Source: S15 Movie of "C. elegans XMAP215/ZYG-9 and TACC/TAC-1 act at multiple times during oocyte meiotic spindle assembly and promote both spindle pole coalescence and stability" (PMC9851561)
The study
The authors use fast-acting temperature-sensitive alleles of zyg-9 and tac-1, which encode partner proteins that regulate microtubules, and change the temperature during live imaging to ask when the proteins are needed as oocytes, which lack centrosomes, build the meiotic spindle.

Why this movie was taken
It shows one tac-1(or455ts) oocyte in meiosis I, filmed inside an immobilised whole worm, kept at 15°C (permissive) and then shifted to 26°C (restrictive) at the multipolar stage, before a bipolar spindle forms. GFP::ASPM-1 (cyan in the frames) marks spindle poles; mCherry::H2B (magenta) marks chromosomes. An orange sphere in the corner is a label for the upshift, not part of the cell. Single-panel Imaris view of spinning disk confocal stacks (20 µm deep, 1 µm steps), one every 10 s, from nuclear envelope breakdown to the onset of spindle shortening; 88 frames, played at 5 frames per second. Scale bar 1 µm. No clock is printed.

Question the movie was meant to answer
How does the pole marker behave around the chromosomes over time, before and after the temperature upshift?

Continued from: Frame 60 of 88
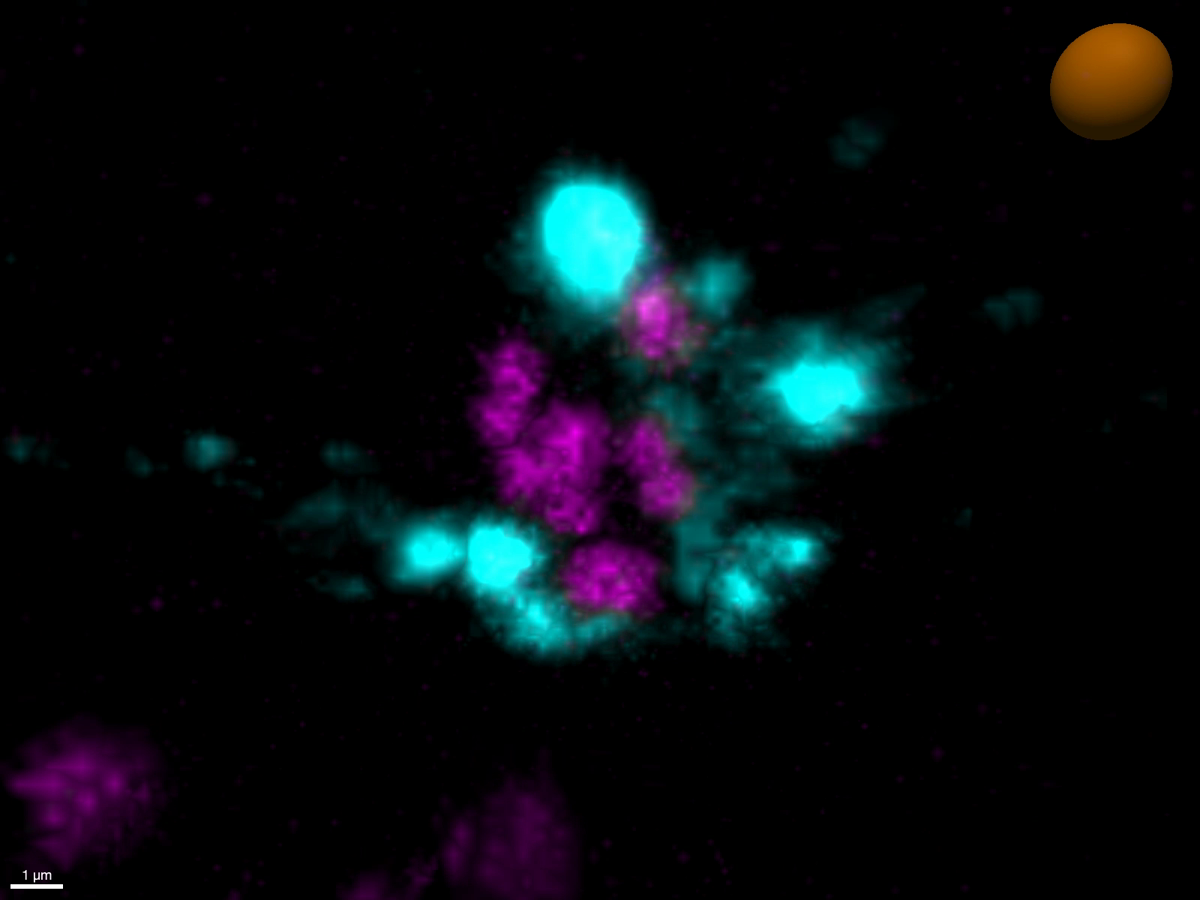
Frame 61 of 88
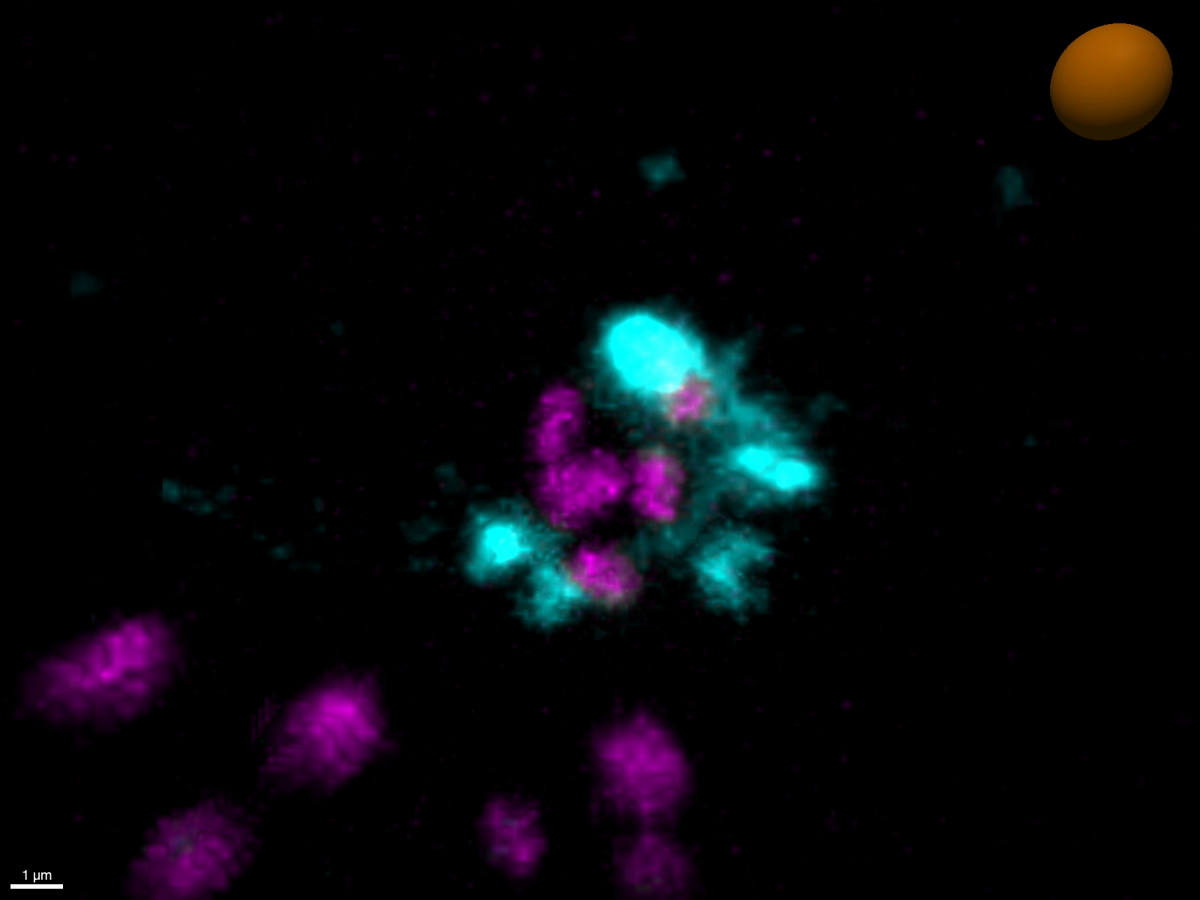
The oocyte consolidates one pole and loosens others, about 290 seconds after the upshift. The two abutting foci of the formerly strongest pole give way to one smaller GFP::ASPM-1 focus, with the dim arc persisting under the nearest bivalent. They may have fused, but the combined signal does not look stronger, so one may have dispersed or left view. The adjacent two-spot site spreads into a forked haze, and the far-side focus resolves into two touching spots, so its recovered compactness was brief.

The whole assembly, bivalents included, appears about a quarter smaller as outlying H2B bodies, probably neighbouring nuclei, enter view. This suggests worm movement or a changed view rather than spindle contraction. Even so, the outer pole and far-side site approach disproportionately, from roughly 5.3 to 3.3 µm, and ASPM-1 strands now bridge them. Motors may be drawing linked minus ends together, but multipolarity persists.

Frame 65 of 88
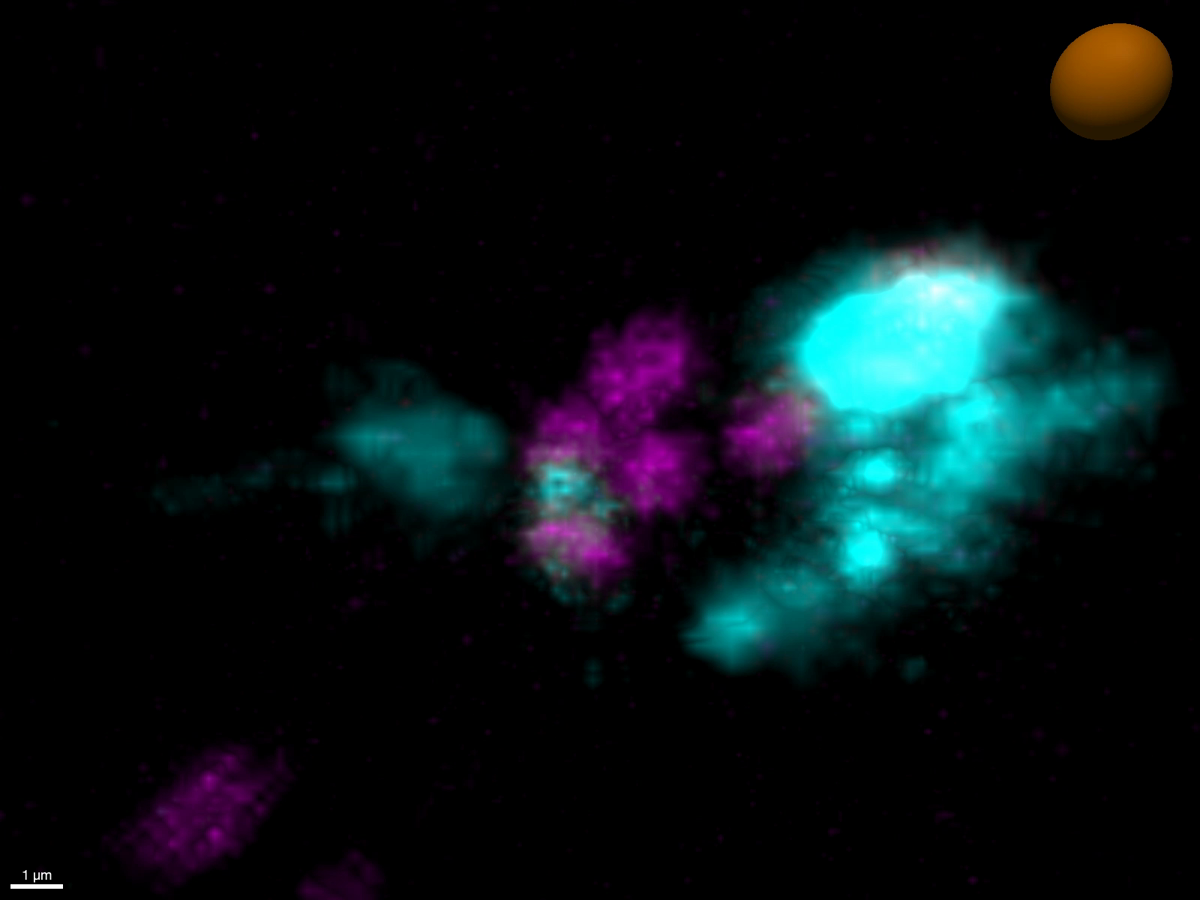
The oocyte gathers pole material on one side of the bivalents while the opposite pole disperses, reaching about 330 seconds after the upshift. Over 30 seconds, the far-side focus moves from roughly 3.3 to 2 µm from the outer pole, and the forked haze recondenses and joins it through a GFP::ASPM-1 strand. Motors are probably drawing linked minus ends together, though rotation may exaggerate the approach.

The formerly strongest pole resolves into two foci again within 10 seconds, so its apparent single focus was probably overlap rather than loss. One focus then stretches outward, and this side ends as a dim patch with a trailing strand.

In the last 10 seconds the whole assembly, bivalents included, looks abruptly larger and blurrier, so its size cannot be read as growth. The end bivalent now overlaps the outer pole's far edge, perhaps at another depth. The layout is lopsided, but the larger side remains a ragged sheet with separate spots, so clustering has not yielded two focused poles.

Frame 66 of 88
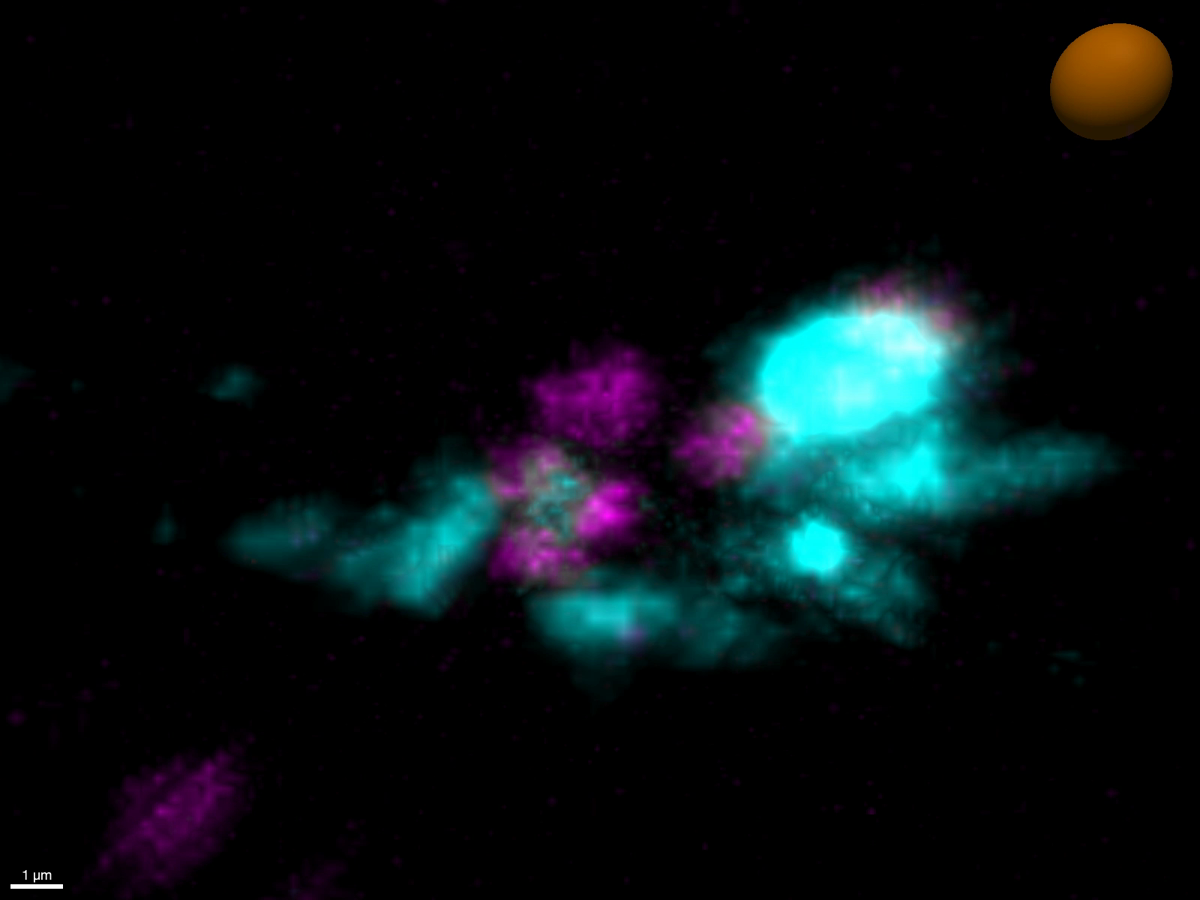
The oocyte gives up part of its lopsided arrangement in these 10 seconds, as the ragged sheet beneath the outer pole breaks into separate sites by about 340 seconds after the upshift. Two spots within it give way to one compact, brighter GFP::ASPM-1 focus, so minus ends can still cluster locally, although one spot may have moved over or under the other.

The sheet's trailing patch separates from this focus, their distance growing from about 3 to 4 µm, and ends beneath the bivalents, much nearer the opposite pole (roughly 7 to 4 µm). That pole, fading a moment ago, recondenses into a brighter bar against the bivalents with a dim tail. Pole material may be sliding along bundles from one side to the other, but rotation could carry both patches this way.

Four bivalents pack closer, while two remain by the outer pole. Linkage between sites again fails to hold, consistent with unstable poles when TAC-1 is impaired.

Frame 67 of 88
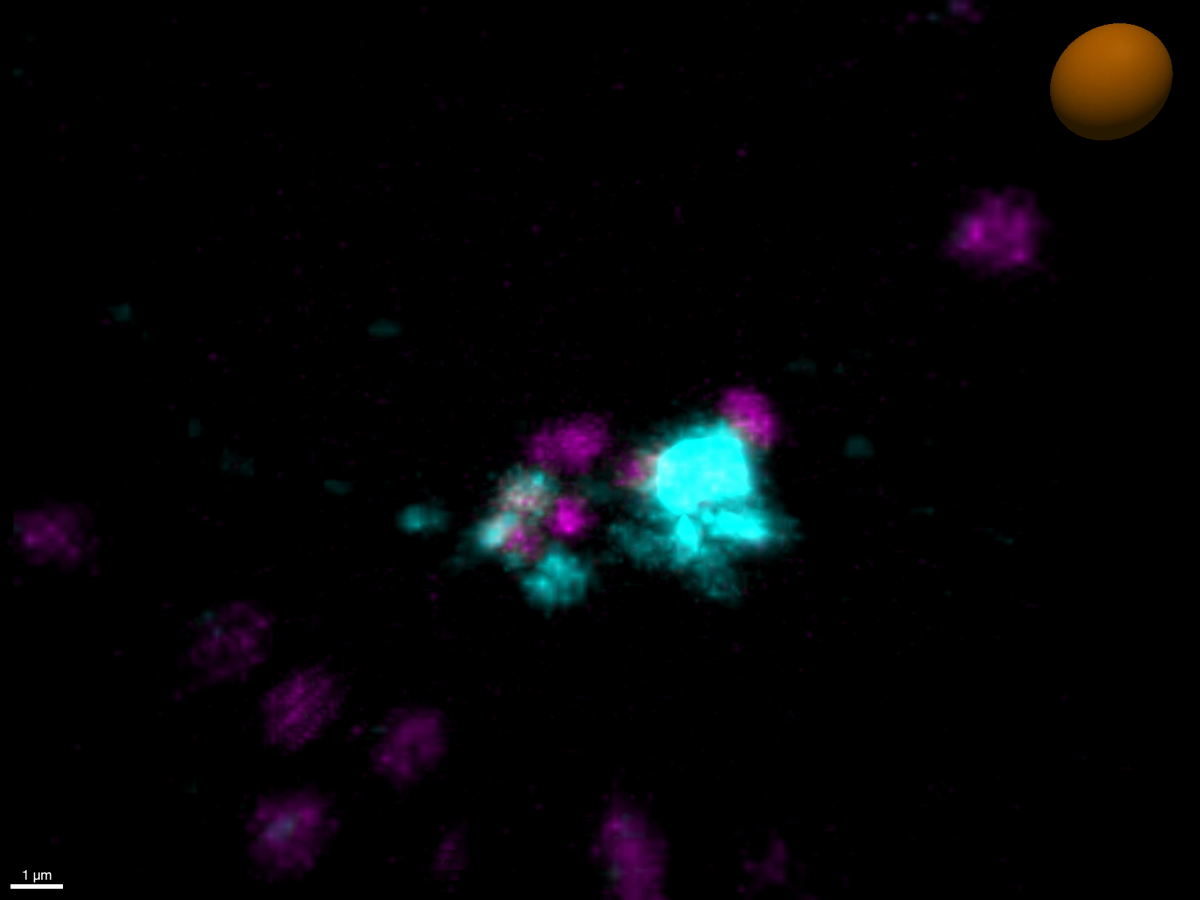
The oocyte draws the compact focus back against the outer pole, so the loosening on this side was short-lived, about 350 seconds after the upshift. The whole assembly, bivalents included, looks roughly 40% smaller as outlying H2B bodies re-enter view, so overall shrinkage is a change of view, and micrometre distances from the last two, enlarged frames shouldn't be trusted. Relative to the bivalents, though, the GFP::ASPM-1 focus closes about a third of its gap and now touches the outer pole, while its neighbouring bright spot keeps its place. Motors are probably gathering linked minus ends here, although rotation could contribute.

Across the bivalents, the bar shortens onto the nearest one and its tail is left as a separate spot, while the patch beneath contracts into a rounder clump. These smaller sites remain unjoined opposite one dominant pole. Pole material thus stays concentrated at one end, and local clustering with TAC-1 impaired has still not produced a matching second pole.

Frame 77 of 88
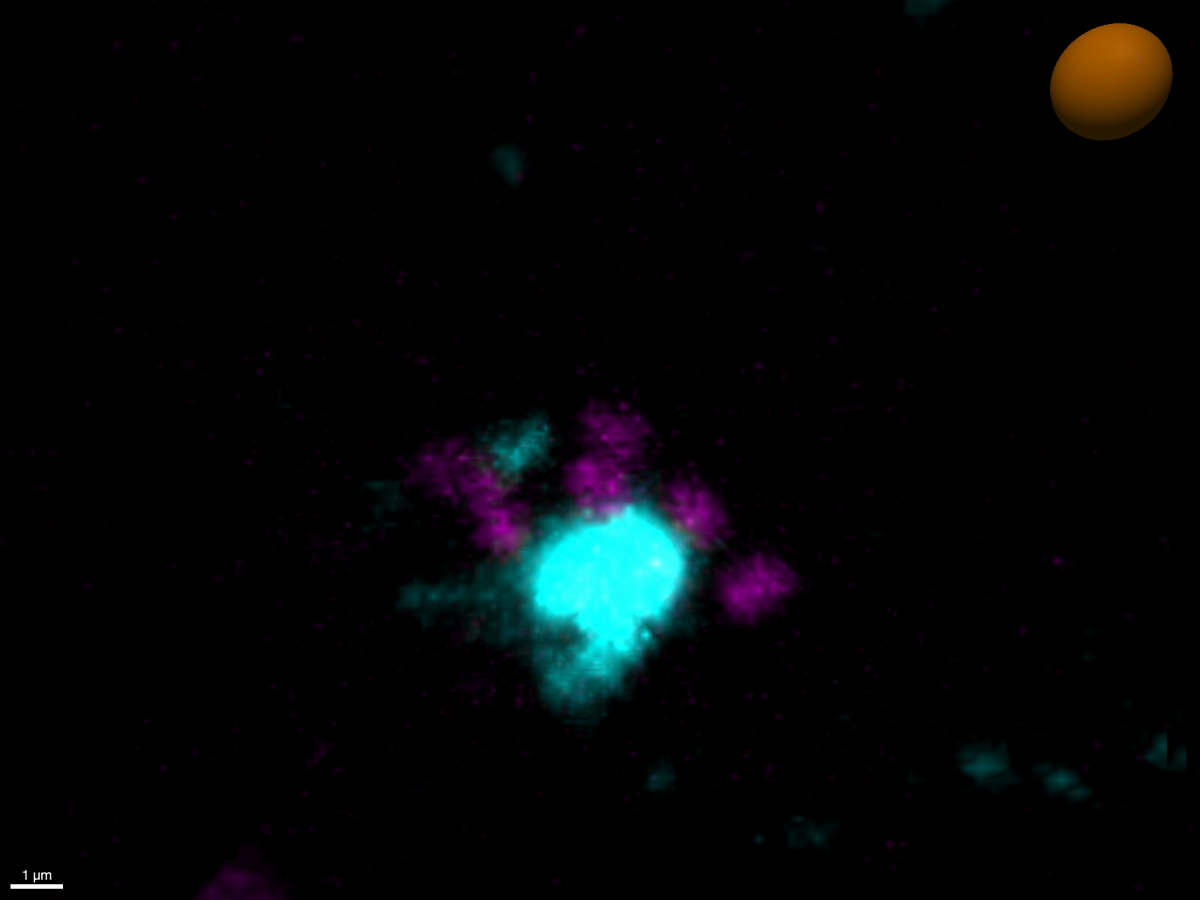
The oocyte collapses most of its pole material into one dominant pole, leaving it nearly monopolar about 450 seconds after the upshift. The outer pole first absorbs its adjoining foci within about 20 seconds, then briefly stretches into two touching lobes about 400 seconds after the upshift before rounding up again. Across the bivalents, the small sites have two fates. The outermost brightens, then seems to draw out within 10 seconds into a long strand that fades to a faint streak. Another condenses into a bright GFP::ASPM-1 focus among the bivalents, which moves from roughly 3 to under 2 µm from the large mass, with a brief bridge between them, abuts it and disappears into it. Motors probably drew linked minus ends together, leaving a mass that measures about 3 µm wide, although bivalents also look roughly a third smaller than earlier, so this probably understates its size. Overlap in depth remains possible, and earlier contacts did reverse.

Only a weak patch, about 3 µm away among the bivalents, remains opposite. The bivalents now fan around one side of the dominant pole, as expected if their microtubules converge there.

Failing cohesion between sites, my earlier emphasis, therefore doesn't explain this outcome: clustering succeeds, but two balanced, opposing poles are not maintained.

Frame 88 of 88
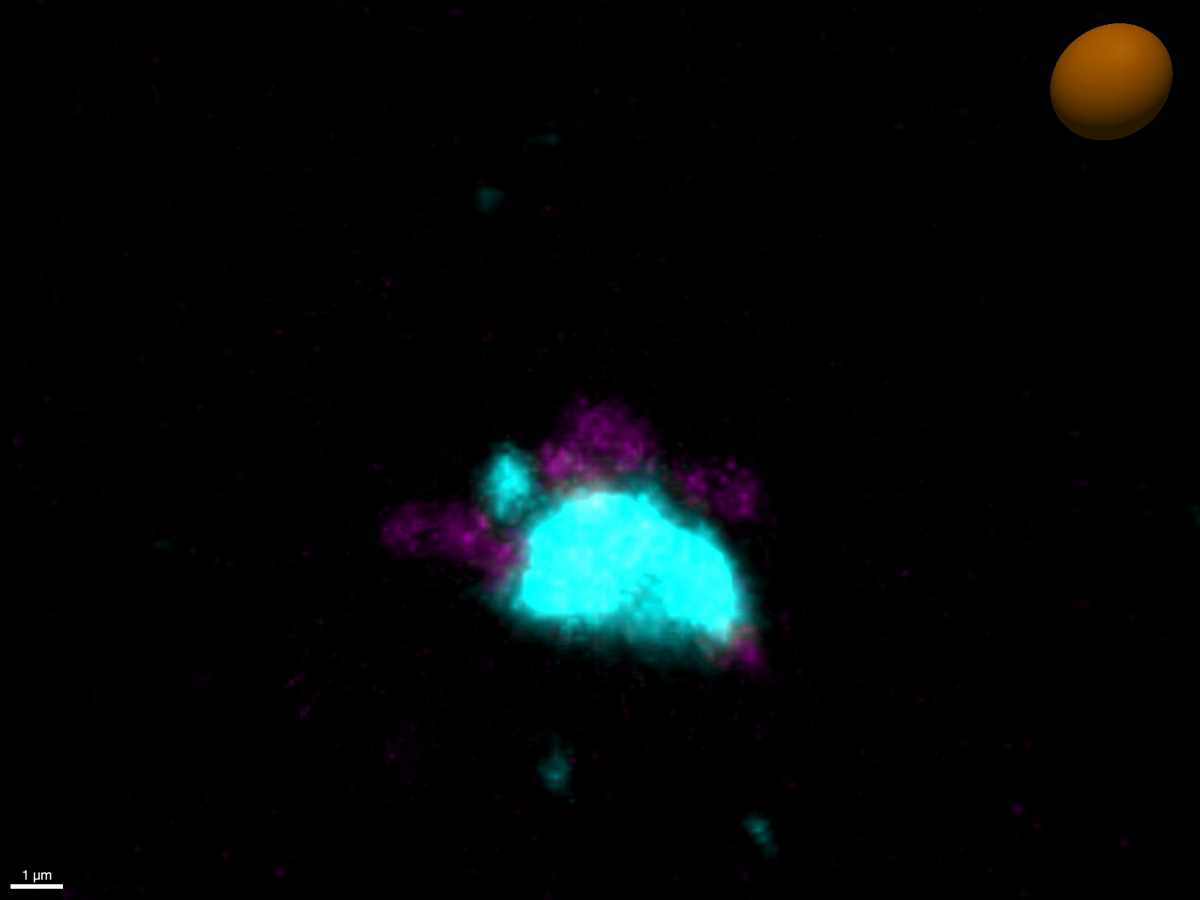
The oocyte reaches the end of the recording, at the onset of spindle shortening, with one dominant pole and no matching opposite pole, about 560 seconds after the upshift. The dominant pole first rounds up while its tail thins and detaches as a fading fragment. It then spreads along the inner side of the bivalents, from about 3 to 4.5 µm wide, while the lone bivalent at one end is drawn against it. A cleft opens in the GFP::ASPM-1 mass and deepens over about 20 seconds until two lobes are barely joined, then largely closes in the last frame. Pole splitting and rejoining may thus be continuing inside the mass, though saturated signal hides its internal structure.

The weak patch among the bivalents condenses into a small, bright focus and persists beside the mass, so the spindle is not strictly monopolar. The bivalents stay fanned around the dominant pole, some extended away from it, which would give homologs little opposing pull.

With TAC-1 impaired after multipolar assembly, minus ends still cluster, but this oocyte does not establish balanced bipolarity. In other work, removing TAC-1 left single poles intact in spindles made monopolar on purpose (PMC9757581), so a large cohesive pole is compatible with its loss. The outcome fits a continuing need for TAC-1 in bipolarity, although this movie alone lacks a control.

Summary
C. elegans oocytes lack centrosomes, so they build spindle poles by clustering microtubule minus ends, which ASPM-1 marks indirectly. At 15°C, GFP::ASPM-1 was near background for about the first minute, then built up in patches around the bivalents by about 110 s (frame 12), probably along early microtubule bundles. By 220–300 s these had tightened into several foci, two of them facing each other across a more compact chromosome group. The upshift came at about 310 s.

The existing poles survived it, but within a minute the oocyte had extra sites. Until about 350 s after the upshift, foci met, parted, frayed and recondensed, and brief near-bipolar layouts were lost (frames 53–55). From then to about 450 s, most pole material merged into one mass, probably through motors and crosslinkers acting on minus ends. At the end, about 560 s after the upshift, one pole about 4.5 µm wide, nearly split by a cleft shortly before, dominated beside a small focus, with bivalents fanned around it. Clustering thus persisted, but balanced bipolarity did not follow.

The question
The movie answers the descriptive question clearly. Before the upshift, pole marker appeared around the chromosome group as scattered patches and coalesced into fewer, tighter foci (frames 12, 23, 31). Afterwards it persisted, gained sites (34, 38), and repeatedly joined and separated (41, 46, 50, 53, 55). It shifted toward one side (61–67), then collapsed into a near-monopolar mass (77, 88).

It only partly shows that TAC-1 is responsible, because it follows one oocyte without its own control. A companion movie of a control oocyte upshifted at the same stage (S13) helps: its poles also remodel and become unequal, but it ends with two poles facing each other across the bivalents. Unequal poles alone are therefore not the defect; the missing second pole is. A zyg-9 mutant oocyte (S14) ends with three poles, so near-monopolarity is not the only outcome when this pair of proteins is impaired. After zyg-9 knockdown, foci fuse and break apart while control foci stay together, and tac-1 knockdown gives similar defects (PMC7328010), which matches the reversals here. An unshifted tac-1 mutant is still needed. Rotation, depth overlap and apparent size changes from frame 61 onward make individual fusions and distances uncertain.

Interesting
1. The dominant pole grew as its rivals disappeared. Attraction between poles may go unopposed when outward forces are weak, producing a single winner. Removing ZYG-9 or TAC-1 does not disturb the poles of experimentally made monopolar spindles (PMC9757581), so such a mass could be stable without them. I am fairly sure of the collapse, unsure of the cause. Photoconvertible ASPM-1 could separate fusion from exchange or new recruitment, and partial depletion of dynein or crosslinkers could test what pulls the sites together.

2. Several bivalents looked two-lobed while the spindle was still multipolar (frames 50–53). Homologs may come under tension before bipolarity, or rotation may simply have revealed their shape; some already looked two-lobed before any poles had formed (frames 2–3). Confidence in tension is low. Kinetochore markers with faster 3D imaging, and microtubule depolymerisation, would test for stretch.

3. ASPM-1 strands appeared beyond the poles within 10 s and then fragmented (frames 55–57). They could be unstable bundles that assembled away from the chromosomes or were expelled from a pole; a later strand (frames 71–72) seemed to be drawn out of a bright focus. I am confident they appeared, but less sure where they came from. Imaging tubulin and a plus-end marker with ASPM-1, alongside temperature-shifted controls, would distinguish these and show whether TAC-1 normally limits them.

